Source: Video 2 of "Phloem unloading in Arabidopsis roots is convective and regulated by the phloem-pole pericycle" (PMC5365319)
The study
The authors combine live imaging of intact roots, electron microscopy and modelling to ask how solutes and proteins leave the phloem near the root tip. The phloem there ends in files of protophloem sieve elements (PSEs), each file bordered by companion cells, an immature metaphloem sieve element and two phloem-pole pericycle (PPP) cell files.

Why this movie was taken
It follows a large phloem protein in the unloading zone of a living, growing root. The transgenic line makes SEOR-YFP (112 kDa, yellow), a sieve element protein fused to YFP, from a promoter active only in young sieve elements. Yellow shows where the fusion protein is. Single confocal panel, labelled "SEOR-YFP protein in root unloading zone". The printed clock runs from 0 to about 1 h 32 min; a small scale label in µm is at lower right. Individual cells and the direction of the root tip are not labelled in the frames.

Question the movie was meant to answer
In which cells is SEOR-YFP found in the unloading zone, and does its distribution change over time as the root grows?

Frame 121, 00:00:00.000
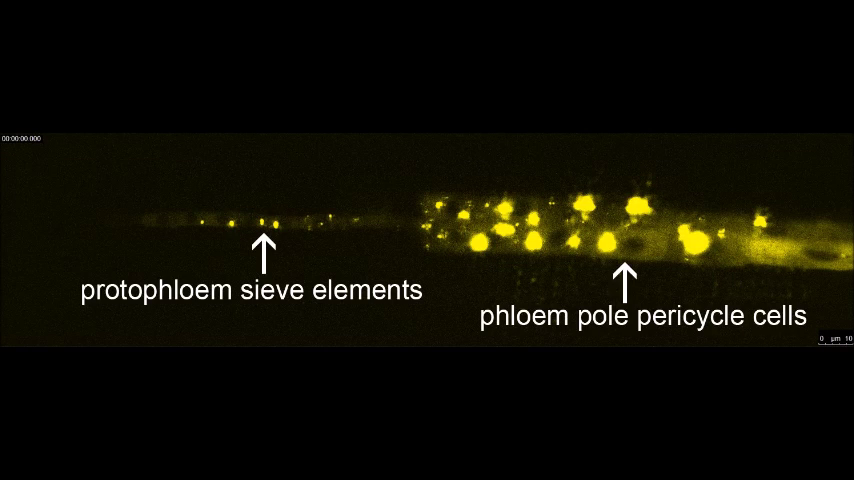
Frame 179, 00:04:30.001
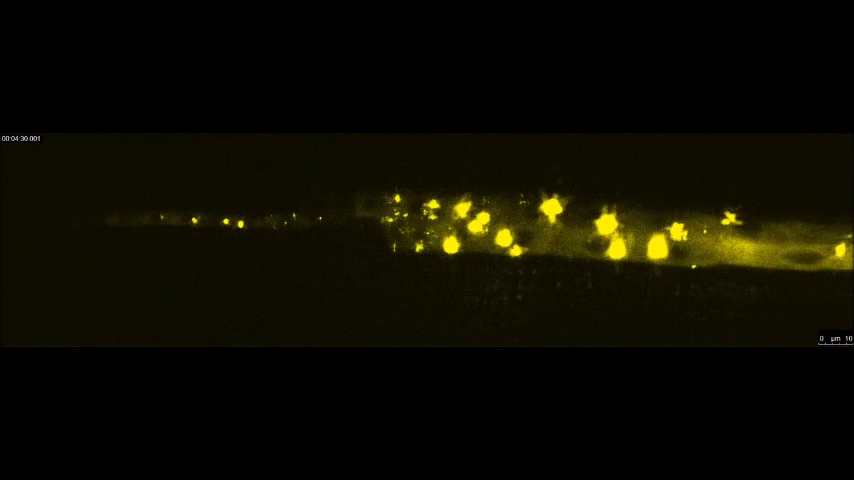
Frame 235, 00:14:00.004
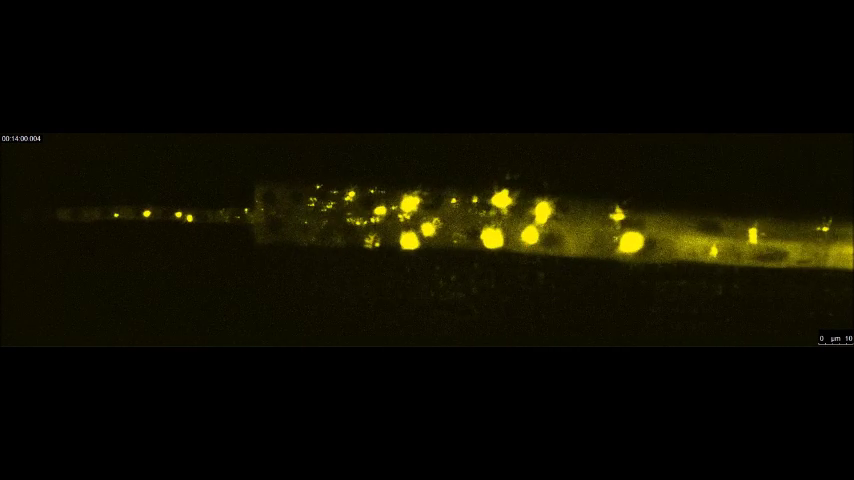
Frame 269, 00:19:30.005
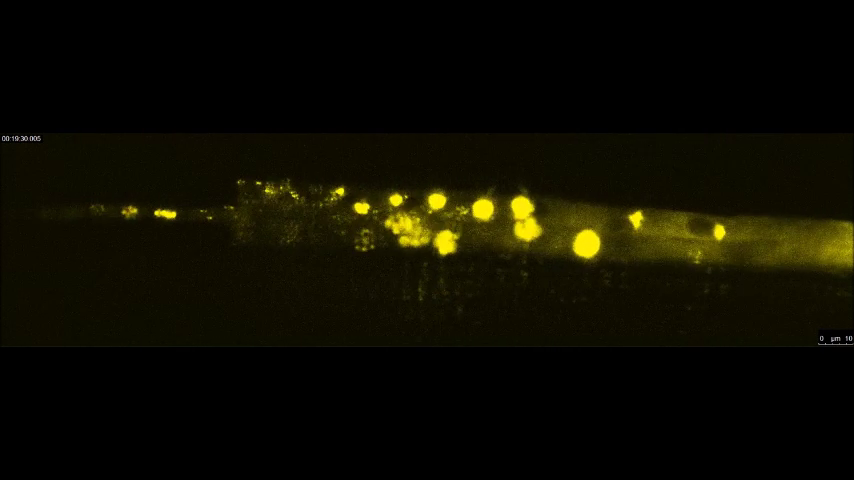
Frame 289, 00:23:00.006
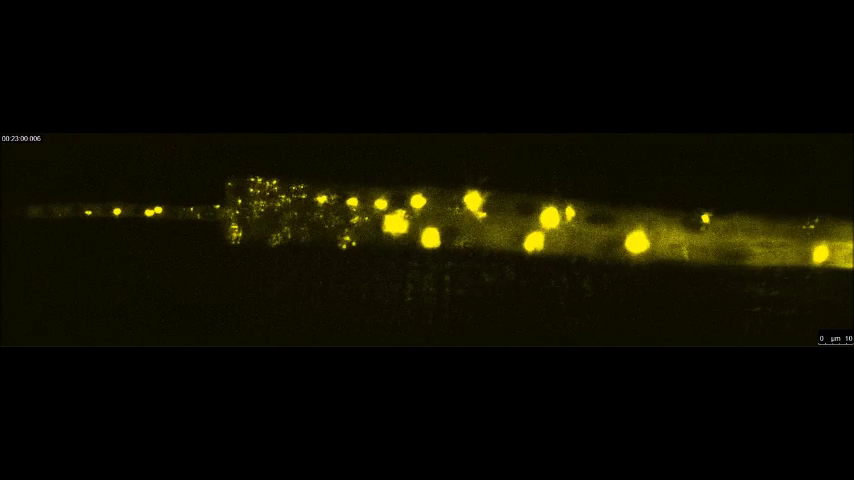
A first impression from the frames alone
PPP cells fill in discrete batches, with two files reaching one shared transverse edge at different times. Seen: one file's next tipward cell fills dimly from about 2:30 to 4:30. A longer stretch containing about three dark ovals then fills in the second file from about 8:30, and the adjoining file fills to the same edge between about 11:30 and 14:00. The protein is diffuse, ends sharply, and takes minutes to build up. Established: batch unloading from PSE into PPP has already been described, so the step itself is not new. Inference: several short cells filling almost together, with both files stopping at the same level, suggests the batch is set by one PSE unit (perhaps a newly opened or maturing sieve element) rather than by each PPP cell. Different start times in the two files suggest separately gated PSE-PPP interfaces.

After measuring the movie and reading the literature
Sieve element dims as neighbouring cells fill stepwise
In one root, five neighbouring pericycle cell blocks took up a large phloem protein one after another over about eleven minutes, beginning as a stretch of the adjacent young sieve element lost most of its own diffuse protein, and both cell rows stopped close to the level where that stretch ended.

What could not be tested comes first. The movie has no nuclear, wall or ER marker and one optical plane, so sieve-element opening, transfer of protein into a particular PPP cell, and plasmodesmal gating are all inferred. The one comparable movie did not repeat the exact edge.

What is seen, in one episode in one root, is that five phloem-pole pericycle (PPP) blocks fill in steps. After removing root growth by aligning on PSE puncta they turn on at about 2.5, 7.5-8.6, 9.6, 11.6 and 13 min (fits for the last four), with no false onsets in 45 unfilled strips. The files lag by about 4 min and both end at x=159, an edge that is still there at about 55 min.

The first reading needs one correction. Cells within a file do not fill together: in both files the tipward block starts 1.5-2 min before its shootward neighbour, and in the lower file the later one ends brighter. That fits entry into individual PPP cells, as the paper says.

The more informative event is in the sieve element. Between about 2 and 5 min the diffuse YFP at x 168-208 falls to 0.39 of its start, with a sharp step at 162-168, close to the later PPP edge. The first upper PPP block gains signal in the same minutes, and PPP beside the dimmed stretch begins to fill 3-5 min later. This fits a sieve element joining the conducting file, as Video 1 and Figure 1 show with esculin, and the paper's suggestion that PSE contents are disposed of in the PPP.

Several results weaken this. PSE tipward of the step also dims, by 13-27% at 5 min and more by 8 min, and one punctum fades, so some focus drift or bleaching is likely. In Video 4 the two files again fill at different times, but their edges differ by 9-13 px (0 of 1 for the shared edge), the bright PSE extends well beyond the filled PPP, and the batch arrives as a pulse. A PSE unit alone therefore does not set the batch; at most it is permissive, with separate delays per PPP cell. Chance alignment of the edges remains possible, as does degradation or wash-out of SEOR in the PSE.

The paper already reports batch unloading, independent timing and groups of new PPP cells, and Figure 4F,G appears to show this batch before and after. I found no timing of PSE dimming against PPP filling in the source passages read or in eight searches. This is a modest, single-episode addition to a known process.

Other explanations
1) Independent PPP-cell opening, edge match by chance: supported by five different onsets and Video 4's unequal edges; chance of a 2 px match roughly 10% (inference); does not explain the PSE dimming nearby. 0.35.
2) Focus drift: the strand shifts a few rows and one punctum fades, and general PSE dimming of 13-27% may be this; but the ridge-following measure still shows a sharp step at 162-168, a punctum inside the stretch (x about 176) persists, and PPP fills at different times. As the sole cause 0.1; as a contributor, likely.
3) Bleaching: may contribute to the weaker tipward decline; cannot make the sharp local step. 0.05.
4) SEOR promoter active in PPP: wild-type rootstock grafts still fill PPP, though promoter activity in these cells was not tested. 0.03.
5) Spread along the PPP file: does not explain tipward blocks first or L2 above L1; feeding of L2 and U1b from bright older cells is not excluded. 0.15.
6) Degradation or condensation of SEOR in the PSE, or wash-out and dilution by sap, rather than export into U0: not excluded. 0.25.
Rivals 5 and 6 can act together with the main reading.

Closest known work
PMC5365319 (source, opened) is nearest: batch unloading into individual PPP cells at independent times, PSE zero opening, and suggested disposal of PSE contents into PPP. What is left as new is one episode in which PSE dimming, PPP fill order and the common edge are timed and located together.
PMC7210759 (opened): review repeating batch unloading and funnel PD, regulation unknown.
PMC8879574 (opened): callose at the SE-PPP interface reduces unloading; no single-cell timing.
PMC10489895 (opened): review of enucleated sieve elements; passages returned do not describe export into PPP.
PMC11904893 (not opened; opening of abstract): autophagy in poplar phloem formation, an alternative fate for cytoplasm.
Eight searches found nothing closer in the openly licensed set.

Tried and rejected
Simultaneous filling of the batch: rejected, onsets 1.5-2 min apart within a file. Shared edge as a rule: 0 of 1 in Video 4. My earlier statement that PSE tipward of the stretch changes by less than 15% was too strong: it falls 13-27% by 5 min and more by 8 min, so it is withdrawn. Fixed-window PSE sum replaced by a ridge-following measure. U0 fit hit its bound. Edge finder of a check sometimes locked on older, brighter boundaries. Edge-to-punctum tracking jumps. PSE-to-U0 mass balance is a clipped 2D sum in one plane, suggestive only. PSE refilling after 8.6 min may be bleed from filled PPP. Video 4 alignment saturated after frame 43.

